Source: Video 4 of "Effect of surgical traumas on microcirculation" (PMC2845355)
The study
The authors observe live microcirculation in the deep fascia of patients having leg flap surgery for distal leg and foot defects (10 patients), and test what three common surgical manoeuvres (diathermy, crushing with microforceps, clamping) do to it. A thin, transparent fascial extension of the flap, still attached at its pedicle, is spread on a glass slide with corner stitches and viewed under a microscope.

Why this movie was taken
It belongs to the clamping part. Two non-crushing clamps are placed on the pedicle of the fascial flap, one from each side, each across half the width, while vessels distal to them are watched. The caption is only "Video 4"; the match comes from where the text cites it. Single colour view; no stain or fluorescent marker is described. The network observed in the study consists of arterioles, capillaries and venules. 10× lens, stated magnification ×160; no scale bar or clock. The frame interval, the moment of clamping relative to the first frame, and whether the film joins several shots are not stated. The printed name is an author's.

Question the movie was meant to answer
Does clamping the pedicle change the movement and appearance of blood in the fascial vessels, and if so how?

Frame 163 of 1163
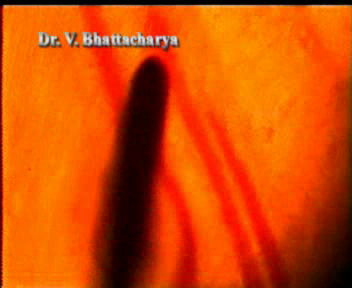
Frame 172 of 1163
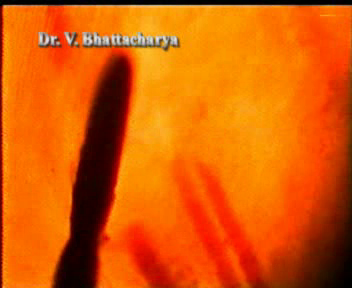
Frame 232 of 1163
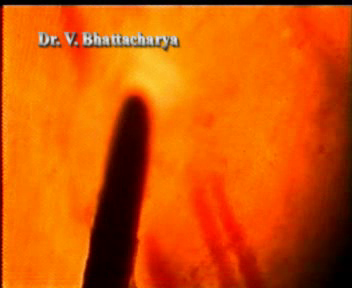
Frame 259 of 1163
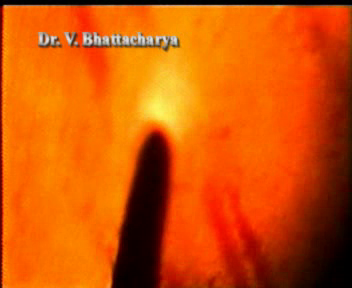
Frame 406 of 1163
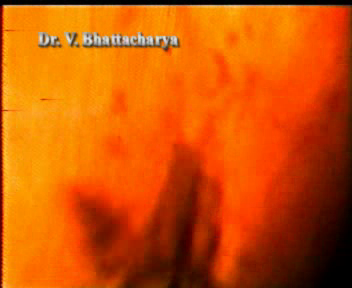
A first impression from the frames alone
Two vessels lose their blood columns together while the adjoining short vessel stays filled. Seen: at 299 both partners of the pair and the lower stub of the widest vessel hold blood. At 332 and 365 only the short vessel remains, and the notes place the loss at 315 to 317. The short vessel lies farther from the shaft but directly beside the long one, and it disappears only as bubbles grow. Earlier emptying reversed when the load eased; this one persists although the tip draws back. Inference: the two vessels may have collapsed or drained selectively, through distance from the load, lower internal pressure (a venule beside an arteriole) or the start of heating. This is a within-field comparison of susceptibility that the background does not describe.

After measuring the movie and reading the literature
Needle empties two vessels, spares the farther neighbour
In one filmed event, the two vessels nearer to a needle pressed on living human fascia lost their blood within a few frames and stayed empty, while a third just beyond them stayed filled until gas bubbles grew; the tissue shifted lastingly at the same moment, which fits local needle or diathermy damage, though the cause was not recorded.

What is untested comes first. The film marks neither current nor force, there is no current-free control, and the vessels cannot be checked after the needle leaves because view and depth change. The cause is therefore inferred, from one event.

Blood makes these vessels visible. Until frame 315 three red columns lie right of the needle: a stub of the widest vessel by the shaft, a long narrow vessel, and a short one just beyond it. By 319 the first two are gone and the third remains. Followed with the tissue, the long vessel is clearly filled in 70 of 70 frames before and in 0 of 35 after, while the short one is filled in 70 of 70 and 35 of 35. The stub goes in the same step. The short vessel is lost only at 393-395, under growing bubbles. A sharp neighbour and a smooth needle path rule out refocusing and make a cut unlikely. The observation stands, with one correction: the long vessel had already paled from 311.

The tissue also shifted. For a given needle position a dark spot lies 12-17.5 pixels lower in 26 of 26 matched frames afterwards, far outside its earlier scatter. In the same matched frames the long vessel is fainter every time, whereas earlier emptying by pressure had reversed. So tissue and vessels changed together near the needle.

I think a local injury, by current or by piercing, is the likeliest cause (about 70%), because the change lasted and the needle later bubbles. Several measurements speak against certainty. The shift starts slightly before the main loss, during a needle stroke. Two of three shaft measures show nothing at that moment and the third subsides. Since traction stayed altered, emptying without injury remains quite possible (about 22%). The spared vessel is the farthest of three, but chance alone would give that one time in three. Nothing identifies arteriole or venule.

The clamping label does not fit this film. Scenes in files 01-03 match figures of other sections, leaving this one as the text's diathermy Video 2, which the authors cite for flow continuing in adjacent undamaged vessels. They also state that vessels suffer only after the fascia is breached. The general result is theirs; the order, persistence and tissue step are not in their text or four figures. None of the eight searches found an equivalent record. It is real, single and modest.

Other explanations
(a) Changed traction or load without injury: the needle slipped and now stretches or kinks two vessels; about 22%. For: the step begins at 313 during a stroke, before the main loss, with the tissue-tip slope unchanged; earlier emptying by pressure reversed. Against: no refilling in 35 of 35 frames or through the next stroke (377-387). But traction stayed altered throughout (spot 12.0-17.5 px lower in 26 of 26), so persistence does not rule this out. Needed test: needle removal with refilling; view and depth change at 401-409, so it cannot be run.
(b) Arteriole-venule difference in pressure or heat sensitivity as the main cause: about 5%. For: neighbours differ in fate. Against: no direction of flow or wall can be read, and distance alone gives the same order. Untested.
(c) Focus step or simple cut: about 2%. Against: checks.
(d) Active vasoconstriction: about 1%. Loss over 2-4 file frames is too fast (established knowledge; frame rate not stated).

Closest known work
Nearest: PMC2845355 (source, opened in full). Same: needle diathermy on human fascia, vessels damaged once the fascia is breached, adjacent ones keep flowing. Left as new: only the frame-level order in three vessels, the persistence measure and the accompanying tissue step, in one event; continuing flow in the spared vessel was not measured here.
PMC10775362 (opened, passages): targeted laser ablation of chosen vessels; selective loss, but aimed by laser and followed for weeks.
PMC9120470 (opened, passages): laser coagulation in chick membrane; larger, faster-flowing vessels are harder to coagulate. Here the widest vessel was among the lost, but it lay nearest the needle, so caliber is not tested.
PMC5975571, PMC12266081, PMC10042905 (abstract openings only): electrical vasoconstriction; laser or bipolar coagulation; not this comparison.
Eight searches found no frame-by-frame record of neighbouring human fascial vessels beside a diathermy needle; only openly licensed papers were searchable.

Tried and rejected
Cut and focus tests at 315-317: not the cause. Patch displacement fields: usable before the event, but left of the needle and at the upper stub the match across it is only 0.3-0.7, so a strain map could not be made and 'uneven' rests on two trackable patches. Automatic spot finding in a check jumped to other structures at 311-313 and 381-389; replaced by template tracking. Roughness as a sign of current: one of three shaft measures stands out, so I no longer count it as support. Refilling after needle withdrawal: not testable. Same test in file 03: not possible, apparent join at 221-223. Arteriole or venule identity and flow: not readable. Corrected from my first draft: template match at 311 is 0.88, not above 0.94, and the tissue step precedes the main loss slightly.

